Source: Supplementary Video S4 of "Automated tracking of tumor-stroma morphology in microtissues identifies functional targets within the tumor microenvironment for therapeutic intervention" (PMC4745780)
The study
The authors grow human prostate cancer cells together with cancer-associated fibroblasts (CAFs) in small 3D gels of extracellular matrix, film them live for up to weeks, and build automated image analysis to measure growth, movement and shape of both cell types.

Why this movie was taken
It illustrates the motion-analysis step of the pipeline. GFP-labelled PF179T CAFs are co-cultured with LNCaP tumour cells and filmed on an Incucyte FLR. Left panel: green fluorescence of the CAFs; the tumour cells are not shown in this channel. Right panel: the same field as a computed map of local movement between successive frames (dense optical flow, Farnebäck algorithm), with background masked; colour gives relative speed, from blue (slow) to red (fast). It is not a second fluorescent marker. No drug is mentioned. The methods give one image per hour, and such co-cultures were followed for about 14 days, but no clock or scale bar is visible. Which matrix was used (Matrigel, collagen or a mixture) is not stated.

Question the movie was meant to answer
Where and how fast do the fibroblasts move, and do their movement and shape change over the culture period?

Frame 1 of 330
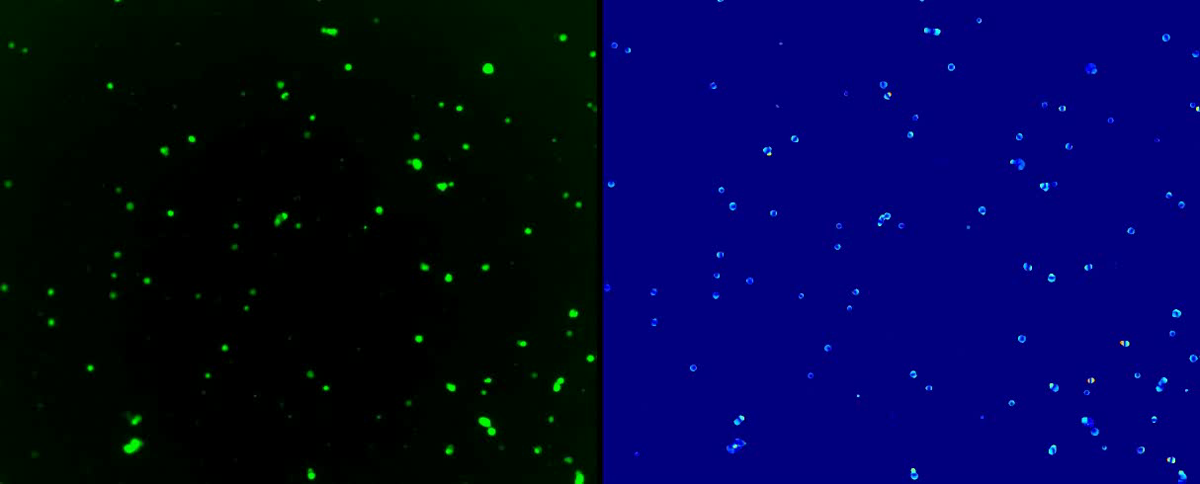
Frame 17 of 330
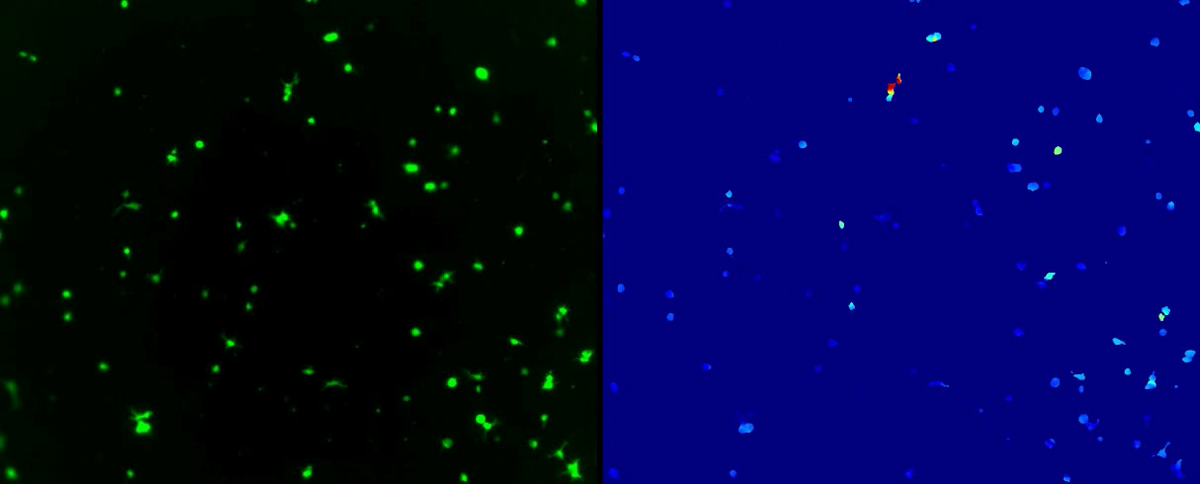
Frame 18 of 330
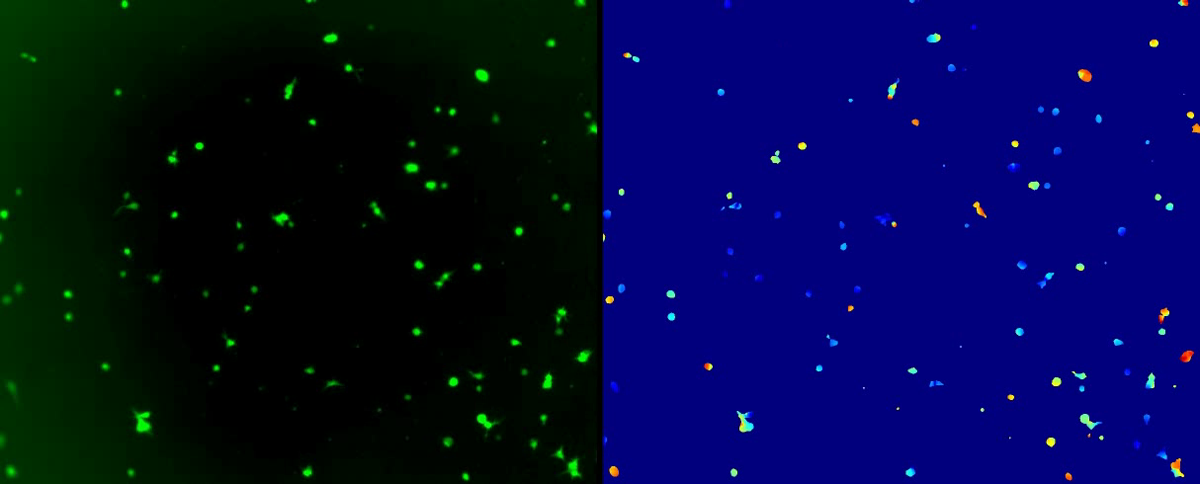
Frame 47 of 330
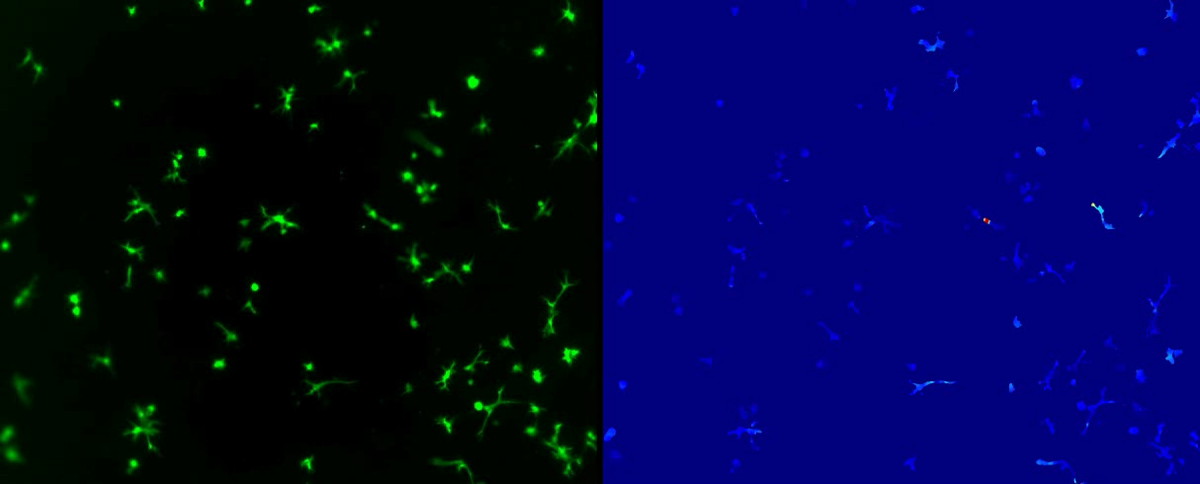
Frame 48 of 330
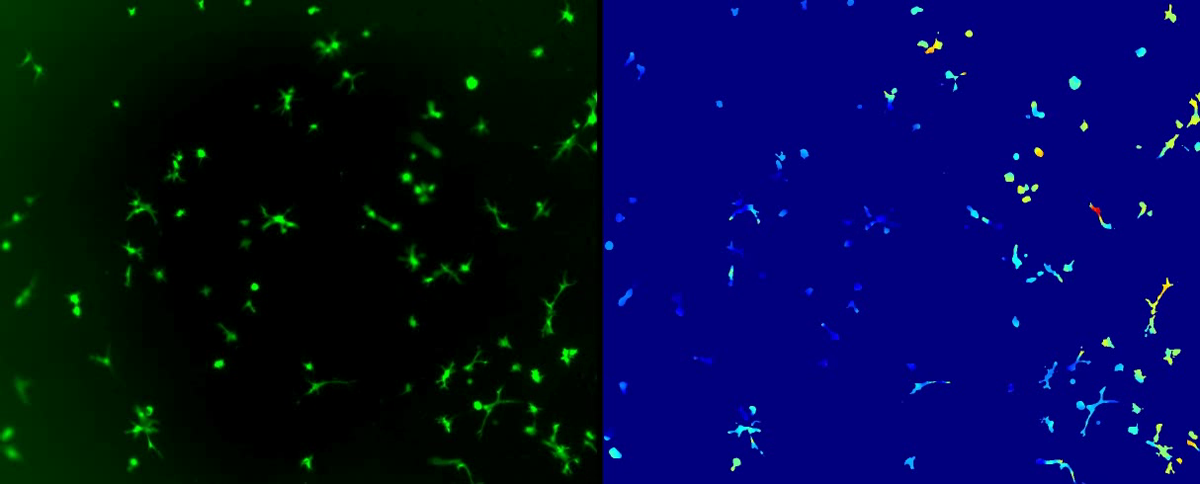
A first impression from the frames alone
Two rounded fibroblasts draw together before either shows a visible protrusion. Seen: the gap between these two round cells shrinks steadily from frame 1 through 10, 17, 29 and 38, and by 47 they touch, at roughly less than half the starting centre-to-centre distance in the close-ups. Both look round until about 47-57. Simple compaction fits poorly: another vertical pair of round cells nearby keeps about the same spacing to frame 17, and a close pair farther inward keeps its spacing to about frame 47. The bright pair at the bottom left also draws together early (note 1). Known: fibroblasts can pull on each other through aligned collagen. Inference: round cells may already be coupled by matrix tension or by protrusions too thin to resolve, so traction could begin before the shape readout shows spreading. Chemotaxis, approach in depth and local gel strain remain possible.

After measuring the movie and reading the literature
Two round fibroblasts meet before visibly spreading
In one culture, two round fibroblasts close about 60% of the gap between them over 46 hourly frames, far more than the surrounding gel shrinks, but the cause is untested, and a sharper movie of other cells in the same culture shows fine bristles on most cells that look round here by frame 17.

What is missing comes first. No movie shows the matrix between these two cells, their fine outline, or their depth, and nothing blocks their contractility. The mechanism is therefore untested.

What is seen is one pair. Two round fibroblasts at the left start 30.1 px apart and are 11.6 px apart at frame 47, when they touch. Both move. The gel shrinks about 6-8% per axis, measured from labelled cells and from unlabelled bodies, which would leave the pair 27 px apart. Six unlabelled bodies around the pair predict 24.9 px, and 0 of 3 unlabelled pairs of similar spacing closed in the same way. The first reader's refutation is answered for bodies beside the pair; none lies between.

Attraction as a rule is not shown. Of 31 close pairs, 17 end closer than the gel predicts and 14 do not; the mean includes zero. The closest pairs, under 25 px, slightly separate, and 2 of 68 pairs at 45-70 px approach as much as this one. The target is the most extreme of its list, so selection is a serious rival. Its excess does grow through the movie, from rank 4 of 31 at frame 5 to rank 1 at frame 47. In two other cultures 4 of 15 and 5 of 23 close pairs approach strongly, against 4 of 26 here; in the second the average is not distinguishable from zero.

Is it 'before any protrusion'? A sharper crop of this same culture gives a mixed answer for other cells. Of seven that look round in S4, about five have bristles at frame 17 and two do not; at frame 9 only one or two have a process. So roundness in S4 does not prove the absence of processes. Equally, the target's early excess of 3.4 px by frame 9 comes when most comparable cells still look smooth, which speaks against my preferred reading. The upper target cell is elongated by frames 25-31.

I favour local pulling or short movement by cells with unresolved processes, about 50%, with chance movement of a selected pair at 30% and truly smooth traction at 12%. The nearest opened paper is PMC10797481, where endothelial pairs approach before contact through deformable fibres; PMC2764386 shows nearly round fibroblasts with short processes in collagen. The source paper shows pulling of organoids and counts extensions, with small bumps scored as round, but I found no pair distance. What remains new is a single measured example.

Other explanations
1) Independent movement or drift of a pair picked as extreme (about 30%): median unexplained CAF motion is 5 px by f47, the pooled effect includes zero, and 2 of 68 more distant pairs do as much. Against: excess grows over 46 frames and is in the top 6 of 31 at all six frames tested, though those ranks are not independent. 2) Smooth gel shrinkage alone: rejected, predicts 25-27.5 px not 11.6. Stabilisation shifts cannot change a distance. 3) Very local gel collapse between the cells (about 10%): not excluded, no body lies between. 4) Traction by truly smooth round cells (about 12%): see novel case. 5) Depth: the lower cell dims and blurs at f5-19, then sharpens, so some depth motion is likely; alone it does not explain lateral approach. 6) Chemotaxis: not testable. Collagen alignment as a requirement is not tested; some pairs approach in s002, taken as Matrigel only by file order (33.3 to 18.4 px, 24.2 to 10.9 px), with tumour cells beside or between some.

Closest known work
PMC10797481 (opened, passages) is nearest: endothelial pairs on deformable fibre matrices extend and migrate towards each other before contact, 46.4% of 28 pairs against 3.9% of 26 on stiff matrices. Same: approach before contact. Differs: other cell type, patterned pairs, fibres imaged, cells visibly extend. PMC2764386 (opened, passages): fibroblasts in collagen start round and pull matrix by protrusion and retraction; scleral fibroblasts stay mostly spherical with short processes; net migration rare. PMC2711623 (opened, passages): fibroblasts and hMSCs deform fibrin up to five cell lengths away. PMC3382645 (abstract opening only): smooth muscle cells displace collagen at up to 300 um. Left as new: only one measured example of two near-round prostate CAFs meeting before visible spreading; no new mechanism.

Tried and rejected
Pooled attraction under 45 px: CI includes zero. Distance bins: 25-35 px averages -4.5 px (n=14), but the bin was chosen after seeing the data, and under 25 px the sign reverses. First tracking of unlabelled bodies in S2 gave 0 tracks; after registration 22 tracks, 1 near the pair, hence six hand matches. Passive pairs in s004: only 2 at 20-70 px of that movie, uninformative. Matrix texture between cells was not measured. Bristle counts are by eye, unblinded, one scorer. Movies S1A, S1C and S7A are named by file order. Corrected from my first draft: the bristle claim was too broad (2 of 7 smooth at f17, most smooth at f9), and 's010 less strong' was wrong for mean excess.

